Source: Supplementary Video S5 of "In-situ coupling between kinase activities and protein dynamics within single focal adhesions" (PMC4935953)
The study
The authors target FRET biosensors for the kinases Src and FAK to focal adhesions (FAs), film human MDA-MB-231 breast cancer cells attaching to and spreading on fibronectin-coated glass, and track kinase activity and FA structure in individual FAs.

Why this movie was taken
It follows one representative FA at a corner of a cell expressing the FAT-Src biosensor; no inhibitor is mentioned. Both panels show the same YPet fluorescence image in grey, with the tracked FA coloured. Left ("Ratio"): colour gives the average ECFP/FRET ratio within the FA; a higher ratio means more Src activity. (The caption says "FAK" ratio here, probably a slip, as the biosensor is FAT-Src.) Right ("Intensity"): colour gives total YPet intensity within the FA, used as the measure of FA structure. Cold colours are low values, hot colours high. Widefield imaging, 100x objective presumed (printed as "1003"); 20 frames, printed clock 0.0 to 19.5 min, so about 1 min apart on average. No scale bar is visible in the frames seen.

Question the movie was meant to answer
How do Src activity and biosensor intensity in a single FA change over time, and how do the two relate in timing?

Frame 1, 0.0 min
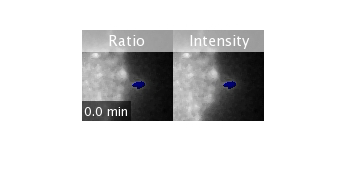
An MDA-MB-231 cell is attaching to fibronectin, and the tracked adhesion sits at its margin, where integrins grip the matrix. Bound integrins recruit talin, paxillin and vinculin, which link them to actin. From other work, FAK docks on this scaffold through its FAT domain, autophosphorylates and recruits Src; Src then phosphorylates FAK, paxillin and p130Cas, promoting both protrusion and adhesion turnover. The biosensor borrows the FAT domain to reach adhesions, so YPet intensity reports how much probe the scaffold holds, a stand-in for its structure. When Src phosphorylates the probe's substrate segment, the probe changes shape and loses FRET, raising the ECFP/FRET ratio; phosphatases reverse this. The movie asks whether Src activity rises and falls with the adhesion's structure, or ahead of or behind it.

At this point the adhesion holds little probe and shows low Src activity, with both readouts at the cold end of their scales. It is a small, slightly elongated patch just beyond the bright cell body, in a dim zone that is probably thin lamella or newly forming protrusion. This fits a nascent adhesion, though one frame cannot exclude a disassembling one. The much brighter cell body probably reflects its thickness and unbound probe, since widefield collects out-of-focus light.

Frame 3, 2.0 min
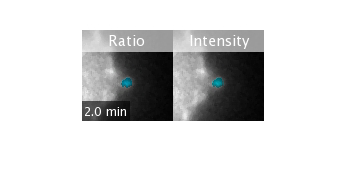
The adhesion is assembling and switching on Src at the same time: probe content and ECFP/FRET ratio both rise by 0.9 min and again by 2.0 min, leaving the lowest part of their scales. This makes the disassembling alternative at the start unlikely. At one-minute sampling neither readout clearly leads, so any lag is too short to see yet.

The patch becomes rounder and its footprint grows by roughly a third, while its YPet signal also brightens. The gain therefore comes both from scaffold spreading over more matrix and from denser packing of FAT-binding partners, such as paxillin. The ratio should not rise merely because more probe arrives, so a larger share of the probe is probably phosphorylated. From other work, clustered integrins concentrate FAK and Src, and their mutual phosphorylation could couple growth to activity.

The cell margin now tapers toward the adhesion and the dim gap between them narrows, probably because the cell spreads up to this anchor or is held out by tension there. The adhesion and a bright spot in the cell body shift together by 2.0 min, so drift is more likely than adhesion sliding.

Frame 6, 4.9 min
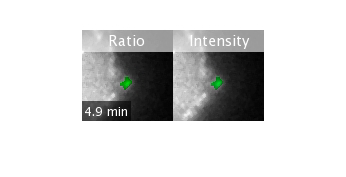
The adhesion keeps assembling while its Src activity climbs: probe content and ECFP/FRET ratio both rise at every step, reaching mid-scale by 4.9 min with no plateau. Sustained, parallel gains suggest that the growing scaffold recruits FAK and Src, and that kinase activity on the probe outpaces phosphatases. The ratio looks marginally further along its scale at 4.0 and 4.9 min, a hint that Src activity may slightly lead structure, but too small to settle timing from colour alone.

The adhesion stays in place at the tapered corner, consistent with firm attachment to fibronectin. It draws out toward the cell body at 4.0 min and looks broader and more angular at 4.9 min. Inward actomyosin pull could extend it this way, as in maturing adhesions elsewhere, though the changing outline may partly reflect thresholding of a dim edge. Bright puncta stand out along the neighbouring margin, perhaps other adhesions or membrane folds.

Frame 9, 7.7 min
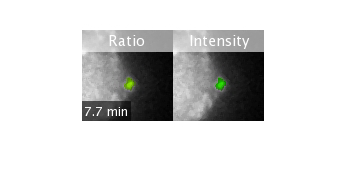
The adhesion's Src activity pulls away from its structure here: the ECFP/FRET ratio dips slightly at 5.8 min, recovers by 6.8 min and jumps toward the hot end by 7.7 min, while probe content stays near mid-scale. Probe accumulation has slowed, yet a larger share of the probe is probably phosphorylated. Activity could rise without more scaffold if FAK and Src already docked there activate each other, or if local phosphatase activity falls. The 5.8 min dip shows how much the ratio can vary between frames, so the small Src lead suggested at 4.0–4.9 min was weak evidence; the 7.7 min gap is larger but needs later frames to confirm it.

The adhesion loses its inward extension and becomes compact, so the earlier pull-driven elongation did not persist. The adhesion and the whole visible cell body shift outward by the same amount at 6.8 min, so this is drift and the adhesion stays fixed relative to the cell. The margin's bright puncta become less distinct, perhaps as folds flatten or small adhesions turn over.

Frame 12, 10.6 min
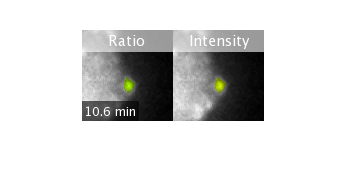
The adhesion's Src activity peaks and begins to fall while its scaffold is still growing. The ECFP/FRET ratio reaches its highest value so far at 8.7 min, then drops at 9.7 and again at 10.6 min, back to about its 7.7 min level. Probe content rises at each step and by 10.6 min sits further along its own scale than the ratio does, so the slowdown in accumulation noted earlier was only a pause.

The two-step fall after a clear peak makes a Src lead over structure more convincing, although the lag cannot be measured until probe content also peaks. Phosphatases are probably overtaking Src, or newly arriving unphosphorylated probe is diluting the phosphorylated pool. From other work, PTP-PEST acts on p130Cas and FAK (PMC5796010) and Csk inhibits Src-family kinases (PMC10382208), but the movie does not identify either.

The adhesion stays compact and anchored at the cell corner while its footprint grows by about a fifth. Its YPet signal per area barely changes, so the added probe mostly reflects scaffold spreading over more matrix rather than tighter packing. Bright spots reappear along the neighbouring margin, perhaps adhesions or folds.

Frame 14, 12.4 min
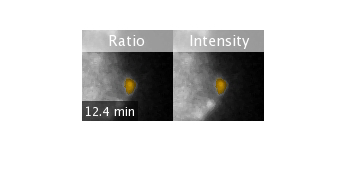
The adhesion resumes raising its Src activity while its scaffold keeps growing: ECFP/FRET ratio and probe content both rise at 11.5 min and more steeply by 12.4 min, when both approach the hot end of their scales. The 9.7–10.6 min fall in ratio was therefore a temporary dip, not the decline after a final peak, and the case for a clear Src lead over structure weakens. Probe content was ahead on its own scale at 10.6 and 11.5 min, and the ratio has now caught up.

Renewed FAK–Src activation on the larger scaffold probably outpaces phosphatases again, since adding unphosphorylated probe alone would lower the ratio. The adhesion lengthens along the cell margin and its footprint grows by about a tenth, enough to account for most of the added probe without tighter packing. The cell body looks dimmer at 12.4 min, but the adhesion's own image dims too while its measured total YPet rises, so this is probably a change of grey display scale rather than a loss of probe.

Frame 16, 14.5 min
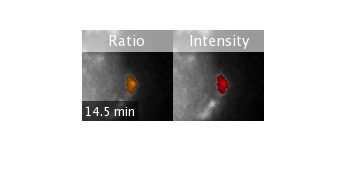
The adhesion's scaffold keeps growing while its Src activity levels off. Probe content climbs at 13.6 min and again by 14.5 min, to the hot end of its scale, whereas the ECFP/FRET ratio rises at 13.6 min and then barely changes. Src and the opposing phosphatases are probably near balance, so newly arriving probe becomes phosphorylated to about the same fraction as the probe already there. Activity flattening before structure could mean that Src will peak first, but one flat step is weak evidence given the earlier dips and recoveries.

The adhesion lengthens along the cell margin and its outline becomes more irregular, yet its footprint grows only slightly, so denser packing probably contributes again alongside the larger area. The neighbouring margin forms a sharper, elongated bright streak. Its bright end has kept the same distance from the tracked adhesion since 9.7 min, which favours another matrix-anchored adhesion over a mobile membrane fold. The cell body looks dimmer, but so does the adhesion while its total YPet rises, so the dimming is mainly a change of display scale and is no evidence that the cell has thinned.

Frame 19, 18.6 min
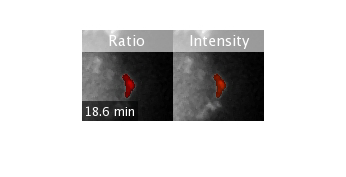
The adhesion's Src activity climbs to its highest level while its scaffold stops growing and begins to shrink slightly. The ECFP/FRET ratio rises by 16.4 min, reaches the hot end by 17.3 min and holds there at 18.6 min; probe content stays near its maximum at 16.4 min, then eases down in two small steps. This corrects my suggestion at 14.5 min that Src would peak first: here structure peaks before, or at the latest with, activity.

From other work, Src phosphorylation of FAK and paxillin promotes adhesion turnover, so high activity may be starting to loosen the scaffold, but the loss is too small to call disassembly. YPet bleaching would also lower intensity and raise the ratio.

The adhesion lengthens by about a quarter into a narrow crescent along the cell margin by 16.4 min, its concave side toward the cell body. Its probe content is unchanged during that step, so the same amount of scaffold has probably redistributed along the edge, perhaps under inward actomyosin tension; scaffold loss begins only afterward. The neighbouring marginal streak bends and fragments, suggesting that this edge is remodelling.

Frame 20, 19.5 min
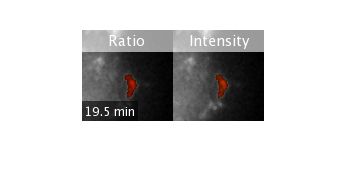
The adhesion's Src activity eases off its peak while its scaffold continues a slow decline: the ECFP/FRET ratio steps slightly back from the hot end of its scale, and probe content falls a little further. Phosphatases may be starting to outpace Src, or phosphorylated probe may be leaving with the scaffold. YPet bleaching alone would raise the ratio, so it does not readily explain this drop, but a single step this small resembles the earlier dips that reversed.

The adhesion keeps its crescent shape and remains assembled. It and the cell body's bright spot shift outward together, so drift is more likely than sliding. The neighbouring streak has resolved into separate puncta, consistent with continued edge remodelling.

Over the whole movie, Src activity and scaffold rise largely together. Structure appears to top out at about 14.5–16.4 min and activity at about 17.3–18.6 min, but the movie ends before disassembly, so this one adhesion cannot establish a consistent lag or show that Src drives turnover.

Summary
As the MDA-MB-231 cell spreads on fibronectin, an adhesion at its corner assembles and activates Src over about 20 minutes. From other work, integrin scaffolds recruit FAK through its FAT domain, and FAK and Src then activate each other while phosphatases oppose them. The FAT-targeted probe reports scaffold through total YPet and Src activity through ECFP/FRET ratio.

Both readouts start low at 0.0 min and climb together to mid-scale by 4.9 min. Src activity then fluctuates: it dips at 5.8 min, peaks locally at 8.7 min, and falls through 10.6 min while probe content keeps growing. Both rise again by 12.4 min. Probe content reaches its highest level around 14.5–16.4 min, and Src activity follows at 17.3–18.6 min. Both ease slightly by 19.5 min.

The adhesion grows mainly by covering more matrix: its footprint roughly doubles by 10.6 min and ends near two and a half times its starting area. Denser packing contributes chiefly in the first 3 minutes. The adhesion lengthens into a crescent along the cell margin by 16.4 min. It never disassembles on film.

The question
The movie answers the question partly. Src activity and probe content rise together overall, from low at 0.0 min to mid-scale at 4.9 min and near the hot end by 14.5 min, so activation tracks assembly closely. The lead is inconsistent: activity runs ahead on its scale at 7.7–9.7 min, structure at 10.6–11.5 and 13.6–16.4 min. Structure tops out first (14.5–16.4 min), then activity (17.3–18.6 min), suggesting a lag of roughly one to four minutes. In the study's movie of another Src-biosensor adhesion over its lifespan, the ratio likewise reaches its maximum as probe content falls, whereas in its FAK assembly movie activity peaks before structure. Separate colour scales, one-minute sampling, possible bleaching and a single adhesion make the lag uncertain. With no disassembly or inhibitor, the movie cannot show whether Src drives turnover.

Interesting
First, Src activity falls at 9.7–10.6 min while probe content rises, then recovers; the lifespan movie shows a smaller dip of the same kind. Local phosphatase bursts, or fresh unphosphorylated probe diluting the phosphorylated pool, could explain this. Confidence is low to moderate; faster imaging with a phosphorylation-dead probe and phosphatase inhibition would test it.

Second, the adhesion lengthens by about a quarter into a crescent between 14.5 and 16.4 min, after a brief inward extension at 4.0–4.9 min. Its probe content does not change during that step and falls only afterward, so its scaffold may be redistributing along a curved actin bundle. The shape change is clear, its cause speculative; actin co-imaging, traction microscopy and a ROCK inhibitor would help.

Third, a neighbouring marginal streak seen at 14.5 min breaks into puncta by 19.5 min, while the tracked adhesion stays intact. The streak's bright end kept a fixed distance from the tracked adhesion from 9.7 to 16.4 min, so it is probably a second adhesion turning over independently, though a membrane fold is not excluded. Confidence is low to moderate; TIRF imaging of paxillin with a membrane marker would separate these.

